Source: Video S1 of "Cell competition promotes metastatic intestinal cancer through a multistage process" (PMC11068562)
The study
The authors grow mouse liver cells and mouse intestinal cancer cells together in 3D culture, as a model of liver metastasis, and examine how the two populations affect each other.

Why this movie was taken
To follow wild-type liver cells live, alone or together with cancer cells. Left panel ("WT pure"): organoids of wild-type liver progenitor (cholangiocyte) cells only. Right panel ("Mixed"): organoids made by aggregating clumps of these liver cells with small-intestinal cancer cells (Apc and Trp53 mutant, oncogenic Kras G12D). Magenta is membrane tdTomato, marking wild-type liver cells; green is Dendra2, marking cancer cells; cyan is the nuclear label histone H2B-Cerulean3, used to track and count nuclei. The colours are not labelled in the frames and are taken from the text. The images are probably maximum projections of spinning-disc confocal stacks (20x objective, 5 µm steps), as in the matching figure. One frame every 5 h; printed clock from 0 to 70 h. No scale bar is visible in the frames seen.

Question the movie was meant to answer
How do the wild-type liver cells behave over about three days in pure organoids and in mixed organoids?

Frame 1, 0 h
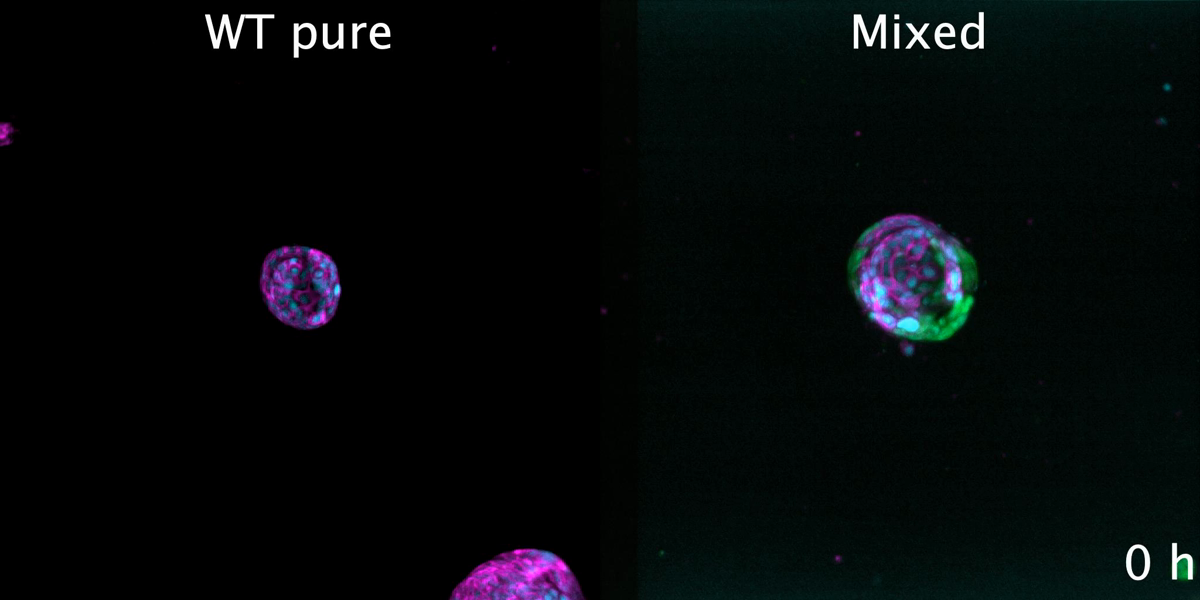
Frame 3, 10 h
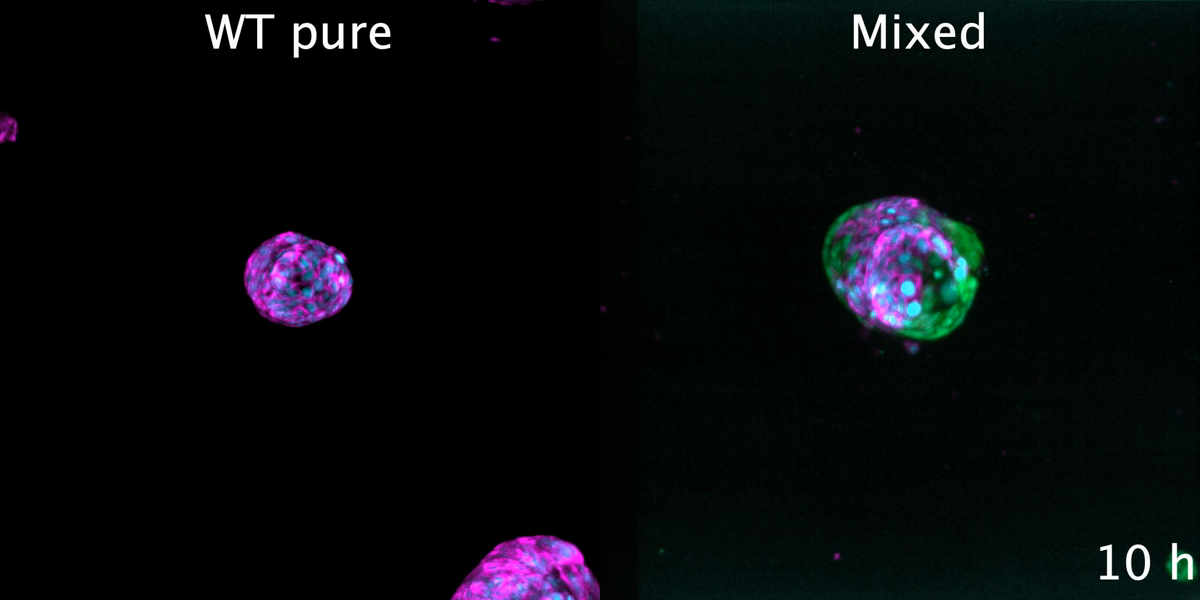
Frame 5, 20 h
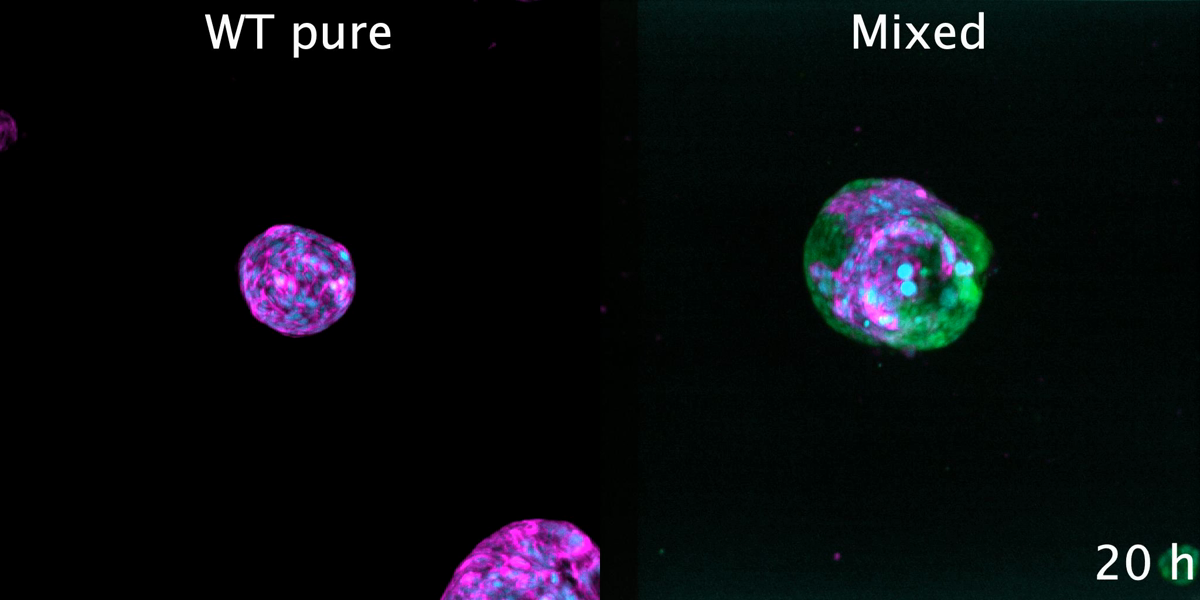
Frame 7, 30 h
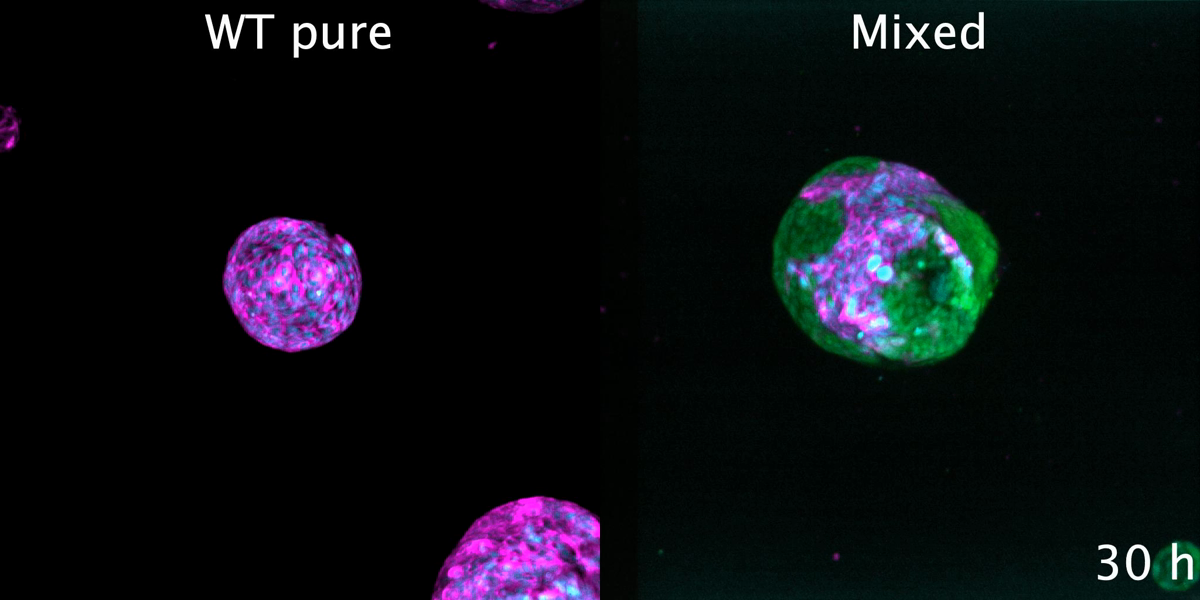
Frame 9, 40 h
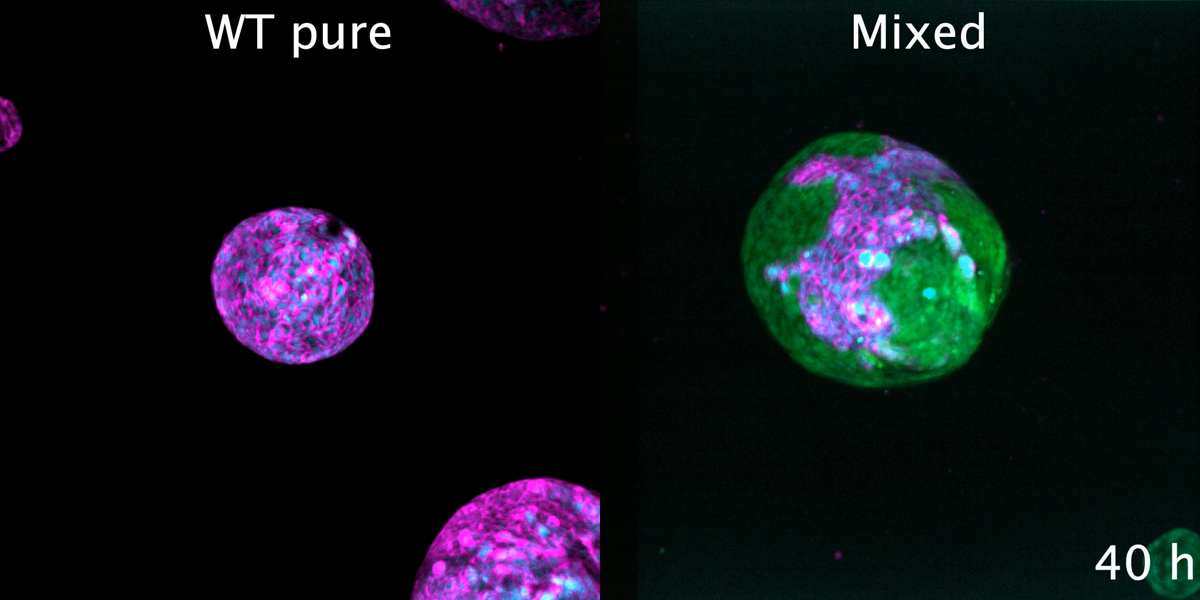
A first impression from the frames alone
The mixed organoid may start as two joined cysts, with the far-border strip marking the old seam. Frames: from about 5 to 25 h a wild-type ring encloses a dark hollow offset inside the larger body, and the outer outline has a notch where two Dendra2 lobes meet. The ring opens into an arc, the notch becomes shallow and the body becomes nearly one sphere by about 40 h. The bright wild-type strip lies on the same line. Established: epithelial cysts can fuse and merge lumens. Inference: the ring may be a wall between two lumens that is later resorbed, so some early change in visible area would be remodelling, not growth. Overlapping near and far walls, or an inward fold, could look the same.

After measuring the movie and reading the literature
Lumpy cell aggregate rounds up; fusion unproven
In one cluster made by sticking liver and cancer pieces together, a lumpy start with a ring-like pattern inside smooths towards a sphere over about 40 hours, but these flattened images cannot show whether two fluid-filled sacs merged.

The test that would decide this, optical sections or a lumen marker, cannot be run on these projections. What follows concerns one mixed organoid.

It begins as a dented body. In the first 25 h a bright arc rich in wild-type liver cells surrounds a darker, off-centre area, and the right edge is notched where two cancer-labelled lobes meet. The notch is 8.7% of the organoid radius deep at 5 h, 4-5% at 10-20 h and 2% at 25 h, then at background level. Outline curvature there moves unevenly from concave to flat. Two other dents last to about 30 h, which fits several lumps rounding up better than two halves.

The ring is less secure. Its lower right is cancer-labelled from the beginning. Circle fits did not follow one structure, and found an equally good dark-centred ring in the pure wild-type organoid at 5-10 h, as projecting a hollow cyst would produce. That pure organoid also develops an outline dent at 30-40 h, so neither sign is specific to joined cysts. By 30-40 h a cancer patch fills the area inside the arc, the arc becomes its wild-type border, and the bright strip persists. No wall across a lumen needs to disappear.

That early size change is remodelling finds little support. Projected area rises 1.17-1.23-fold per 5 h to 50 h without a jump, and the notch is at most 1.16% of area at any threshold. This does not test lumen fusion strictly. Visible wild-type area could be biased by overlap, but the paper counts nuclei.

By eye, 3 of 5 other movies show early lumps or dents; 2 of these 3 become nearly round, one of them pure cancer. In S3 a lobe and wild-type strip persist. None of the 5 resolves an internal wall.

The source paper explains the lumpy start: clumps are deliberately aggregated to form single organoids, as Figure 1A draws. Figure 1E' shows this organoid without comment on lumens. Multiple lumens fusing to one is established in other epithelial spheres, and cyst aggregates connecting lumens in airway organoids.

I favour rounding of an aggregate plus projection overlap (about 70%), with a two-lumen wall and a fold at about 15% each. Rounding is seen; depth, lumen number and cause are untested. It is a useful caution about early projections, of low novelty.

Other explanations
1. Two lumens with a wild-type wall that later opens or is resorbed: about 15%. For: offset ring, strip ending at the notch, rounding; lumen fusion is common in epithelial spheres. Against: the strip persists, several dents rather than one seam, a similar ring in the pure control, no jump in area, 0 of 5 movies resolve a wall, and airway cysts in Matrigel fused in under 20% of aggregates or fewer (other tissue). Missing test: optical sections. Not excluded.
2. Inward fold or crease of one continuous wall, flattened by inflation: about 15%. For: gradual flattening; dark crease lines in S3; folded-looking organoids in Figure 1B and B' at day 4; a dent in the pure organoid. Against: cannot be separated from the main account in projection.
3. Noise, drift or display artefact as the whole cause: very unlikely for the notch, which keeps its angle over consecutive frames and shows at three thresholds, although its exact depth is uncertain. Segmentation at 55 h and 70 h is disturbed by background and label, outside the window.
4. Early area change through remodelling: no support for the whole outline (area up 1.17-1.23 times per 5 h to 50 h; notch deficit at most 1.16% of area at any threshold used). Visible wild-type area: untested for overlap.

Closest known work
Nearest, PMC12238380 (opened in passages): MDCK, pancreatic and epiblast spheres form several lumens that fuse to one. Same: the proposed process. Differs: lumens marked directly; no wild-type and cancer aggregate. PMC8097322 (opened in passages): airway organoid cysts aggregate and connect lumens, with some interfacial discs left; different tissue, mostly floating culture, fusion rare in Matrigel. PMC8666359 (opened in passages): the authors' mixed-organoid protocol, clumps of 50-150 cells aggregated; lists later fusion of mixed organoids as a problem; lumen merging not described there. PMC8278394 (not opened, search text only): mixed intestinal organoids, different question. Left as new: only the unproven possibility of a wild-type wall between two lumens in this liver-cancer pairing.

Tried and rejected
Ring radius by circle fit: rejected, it jumped between structures and fired equally in the pure control (first attempt, a check, failed with an index error). Convexity on the maximum of all channels: the deepest defects in the mixed organoid often fell elsewhere and included segmentation faults, so green-channel depth at three thresholds and curvature were added. Green-channel depth in the pure organoid gave values as large as in the mixed one; I treat it as a poor outline, but it limits trust in small depths. Area jump as a sign of lumen fusion: none at 5 h sampling, but not validated on a known fusion, so its absence is weak evidence. The repeat counts in other movies are by eye, not measured.

